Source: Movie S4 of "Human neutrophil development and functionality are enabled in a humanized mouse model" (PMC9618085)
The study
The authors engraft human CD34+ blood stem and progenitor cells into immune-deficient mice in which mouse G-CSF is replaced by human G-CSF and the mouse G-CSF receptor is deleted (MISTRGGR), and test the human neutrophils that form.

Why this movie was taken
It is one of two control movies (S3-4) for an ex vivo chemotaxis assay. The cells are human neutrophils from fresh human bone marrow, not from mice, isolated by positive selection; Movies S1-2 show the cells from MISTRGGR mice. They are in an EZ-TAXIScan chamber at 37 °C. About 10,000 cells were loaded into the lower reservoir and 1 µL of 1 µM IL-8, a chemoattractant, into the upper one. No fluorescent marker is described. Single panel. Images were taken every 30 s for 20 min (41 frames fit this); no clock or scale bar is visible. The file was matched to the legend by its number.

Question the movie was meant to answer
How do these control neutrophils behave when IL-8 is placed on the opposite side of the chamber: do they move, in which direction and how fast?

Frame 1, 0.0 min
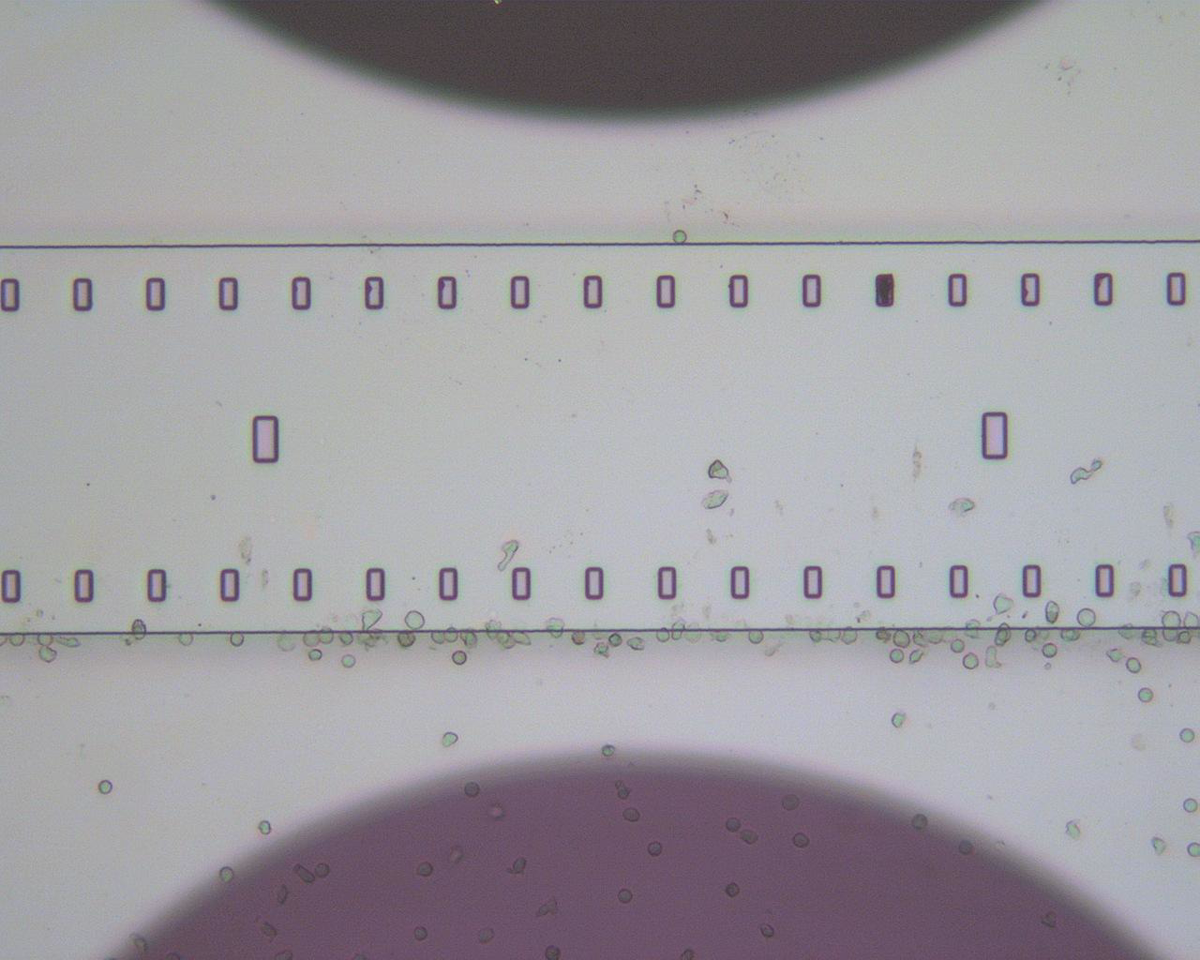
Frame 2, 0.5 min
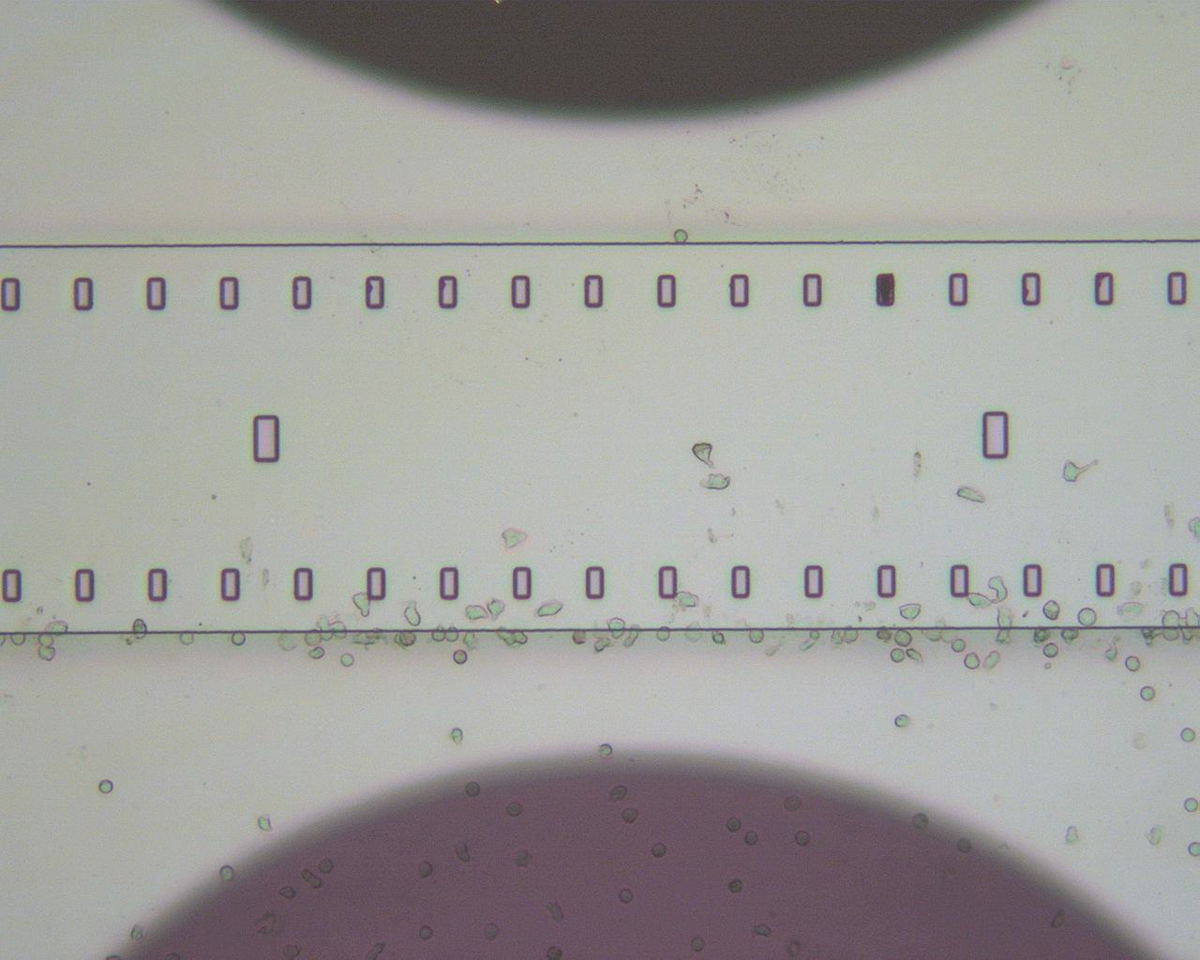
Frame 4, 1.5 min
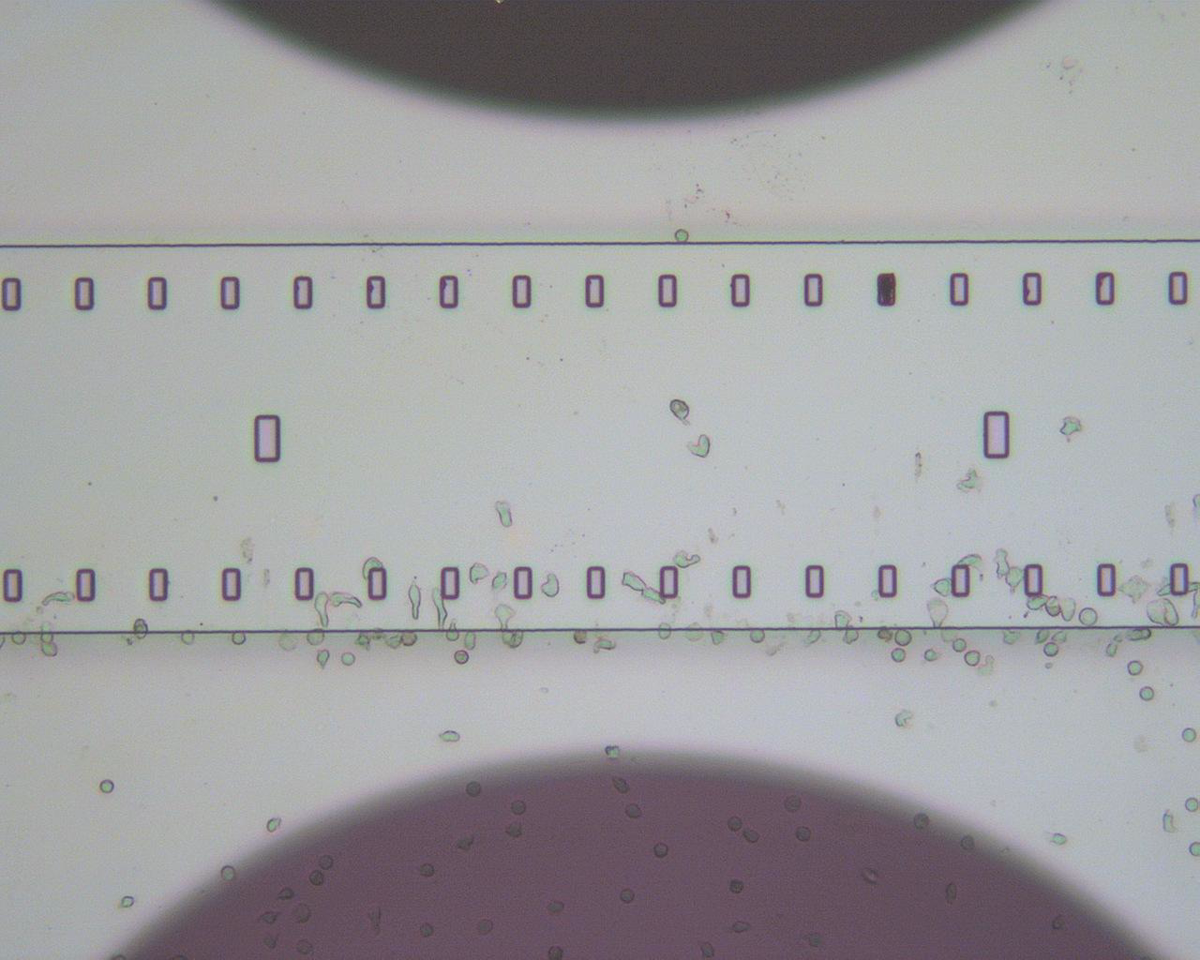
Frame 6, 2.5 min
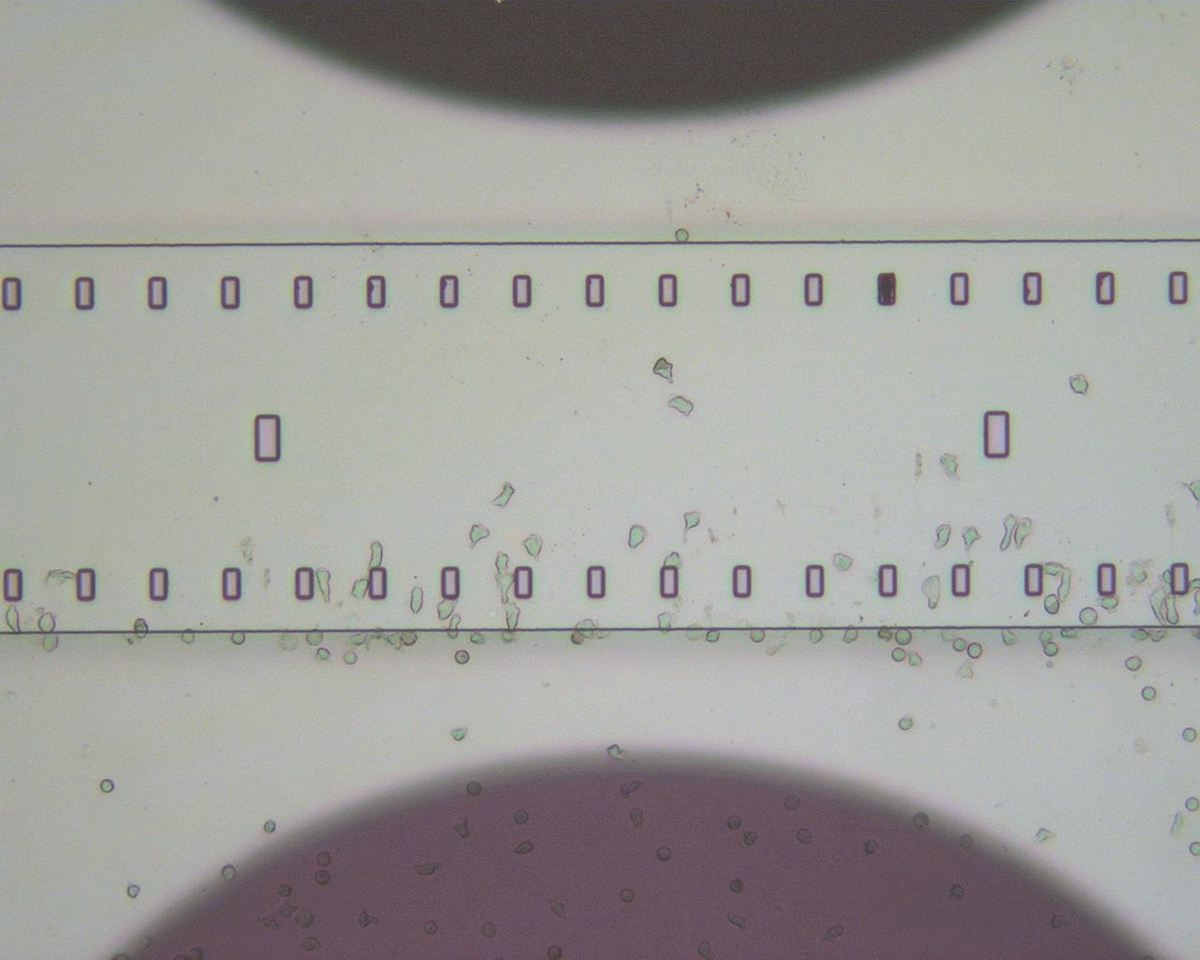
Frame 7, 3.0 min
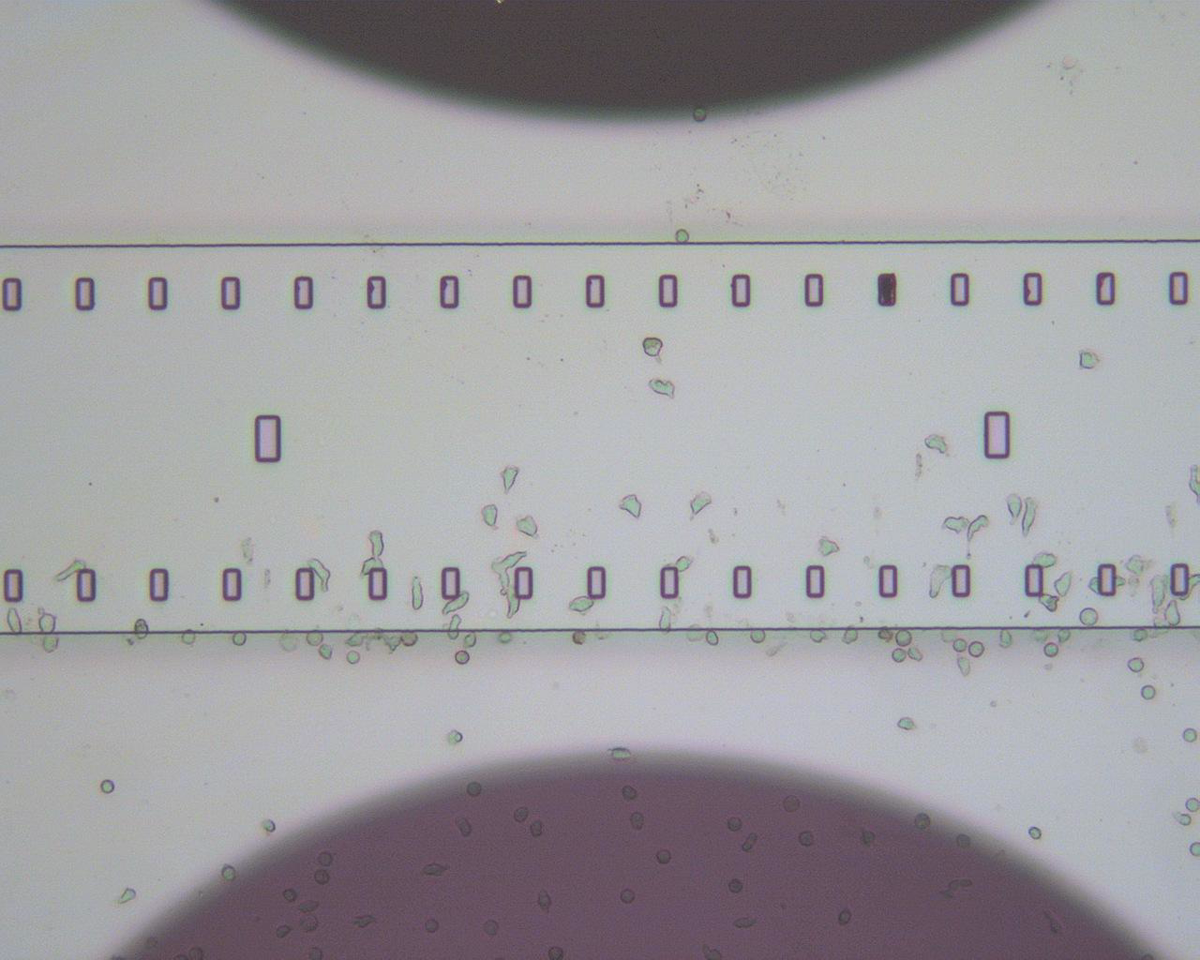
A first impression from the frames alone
A front-runner climbs normally, dwells at a far post, then makes a minutes-long U-turn and loses alignment with the gradient. Seen: the cell that later retreats can be followed back to the darkest, most advanced cell at 0 min. It climbs at a leader's pace until about 4.5 min, dwells at a far post to about 9 min, crawls away from IL-8 with its tail facing the source to about 17.5 min, then turns sideways. Its close follower passed the same post and crossed, so arrival time and place alone do not explain the reversal. Established: neutrophils can desensitize CXCR1/2, and reverse migration from IL-8 has been reported. Inference: the long dwell may have allowed adaptation or rebuilt polarity around an adhesive contact. Its dark look also leaves open engulfed cargo, dense granules or another granulocyte such as an eosinophil. It is one cell.

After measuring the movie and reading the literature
Cells circle a post and walk backwards
One white blood cell climbing toward a chemical attractant crawled round a small pillar and then walked about 140 micrometres away from the attractant while most moving neighbours still climbed; one ordinary-looking cell in a sister movie did a shorter version and then corrected itself.

What is missing comes first: turns per post contact were not counted, and there is no movie without IL-8 or posts. The path is seen; its cause is untested. Two cells support this account.

The retreating cell is real. In S4 one unusually dark cell can be followed through all 41 frames, equally dark before and after the turn. It climbs at 27 µm/min and later covers 141 µm away from IL-8 in 6.5 min (scale assumes a 260 µm terrace). Of 8 other tracks in that band and time, 5 climb at 15-38 µm/min, one at 5, two hardly move and none goes down. Drift is about 3 px. Flow or a collapsed gradient does not explain it. It is 1 retreat against 34 climbing tracks.

The 'dwell' needs correcting. The cell crawls up one side of a far post, over the end facing the source and down the other (f10-16). For about three minutes its front sweeps in several directions while its tail stays on the post; then it lets go and leaves downward.

S3 holds one further case. An ordinary pale cell rounds a far post in the same way (f5-12), retreats 47 µm in 5 min, then turns and climbs back 39 µm. So, in one cell at least, a turn of this kind needed neither the dark look nor first arrival. Small backward excursions flagged in S1 and S3 were mostly not checked by eye, so absence elsewhere is not shown.

The best reading, at about 50%, is that the post turns the cell and stable polarity keeps it going. Several results go against it. The close follower touched the same post and crossed. The dark cell's front pointed partly upward while tethered. Its retreat had no net sideways shift, which also suits active repulsion. The S3 cell corrected and the dark cell did not, which may mean weak IL-8 response through desensitisation, cargo or another granulocyte; that is one cell, and darkness cannot decide.

The paper reports mean speed and directionality, and every plotted control trace ends on the source side (Fig. 3E, Fig. S3e). U-turns by steering the old front are established (PMC8595366), and IL-8 is known to give dispersal or movement away in confined devices (PMC5789854; PMC8653704). What remains is two examples of rounding a post and retreating in an open terrace. The next step is to count turns per post contact with and without IL-8, then stain for Siglec-8.

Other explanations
1. CXCR1/2 desensitisation (about 20% as main cause; could add to the post effect). For: first cell to arrive, long near the source. Against: it did not stop moving; the turn is geometrically complete by f13-16, about 3 min after contact; the S3 cell was not the first to arrive. Not testable without receptor labelling.
2. Active repulsion (fugetaxis) from IL-8 (about 15%). For: straight retreat with zero net sideways shift over 6.5 min; published IL-8 repulsion. Against: it starts at a post and ends in sideways wandering; neighbours climb through the same region.
3. Chance turning of a weakly directed cell that happened to be at a post (about 10%). For: only two cases; no rate per contact. Against: both go closely round the post.
4. Another granulocyte such as an eosinophil, or a cell with cargo (about 40% for the cell's nature; this explains darkness and poor correction, not the turn, and is separate from the shares above). For: darkness is outside the other tracks throughout. Against: it climbed at a fast pace; no stain; no diagnostic colour.
5. Gradient decay or flow (under 3%): neighbours still climb.
6. Identity swap (under 2%): followed in every frame with constant darkness.

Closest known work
Nearest: PMC8595366 (opened, passages). HL60 neutrophil-like cells; states that polarised neutrophils often steer the old front through a U-turn, and shows that a strong rear ignores new receptor input. Same: stable front, U-turn by steering. Differs: optogenetics in straight channels, no posts, no retreat from IL-8.
PMC5789854 (opened, passages): human neutrophils in mazes disperse with low directionality in IL-8; cites the group's earlier finding of migration both towards and away from IL-8. Differs: confined channels, population pattern.
PMC8653704 (review, opened, passages): reports neutrophil chemorepulsion from IL-8, and more reverse migration in IL-8 than in fMLP or LTB4 in tapered channels. The original papers were not opened.
Not opened, abstract only: PMC8167051 (neutrophils steer round focal adhesions as obstacles), PMC10150694 (neutrophil-like cells resolve split fronts at obstacles). Opening only: PMC9630475 (EZ-TAXIScan, uropod retraction defect).
LEFT AS NEW: two examples, in this open terrace chamber, of a primary human marrow cell rounding a post and then going down an IL-8 gradient.

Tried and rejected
Drift, flow and identity swap were checked and rejected for S4; only S2 is duplicated.
Automatic tracking flagged, besides the two clear cases, 1 excursion of 26 µm in S4, 4 of 27-30 µm in S1 and 5 of 28-32 µm in S3. Only one of these (S3 track 84) was viewed; it proved a linking error. The rest are neither accepted nor excluded. It also gave 3 net-downward tracks each in S1 and S3; they were not listed or viewed one by one, though track 84 would be one.
S3 track 101, apparently darker than the S4 cell, was post shadow.
A hue that would identify an eosinophil was sought and not found.
Two tailed cells in S1 that looked like retreats keep their tails away from the source and move little or upward.
Rate of turns per post contact: not obtained.

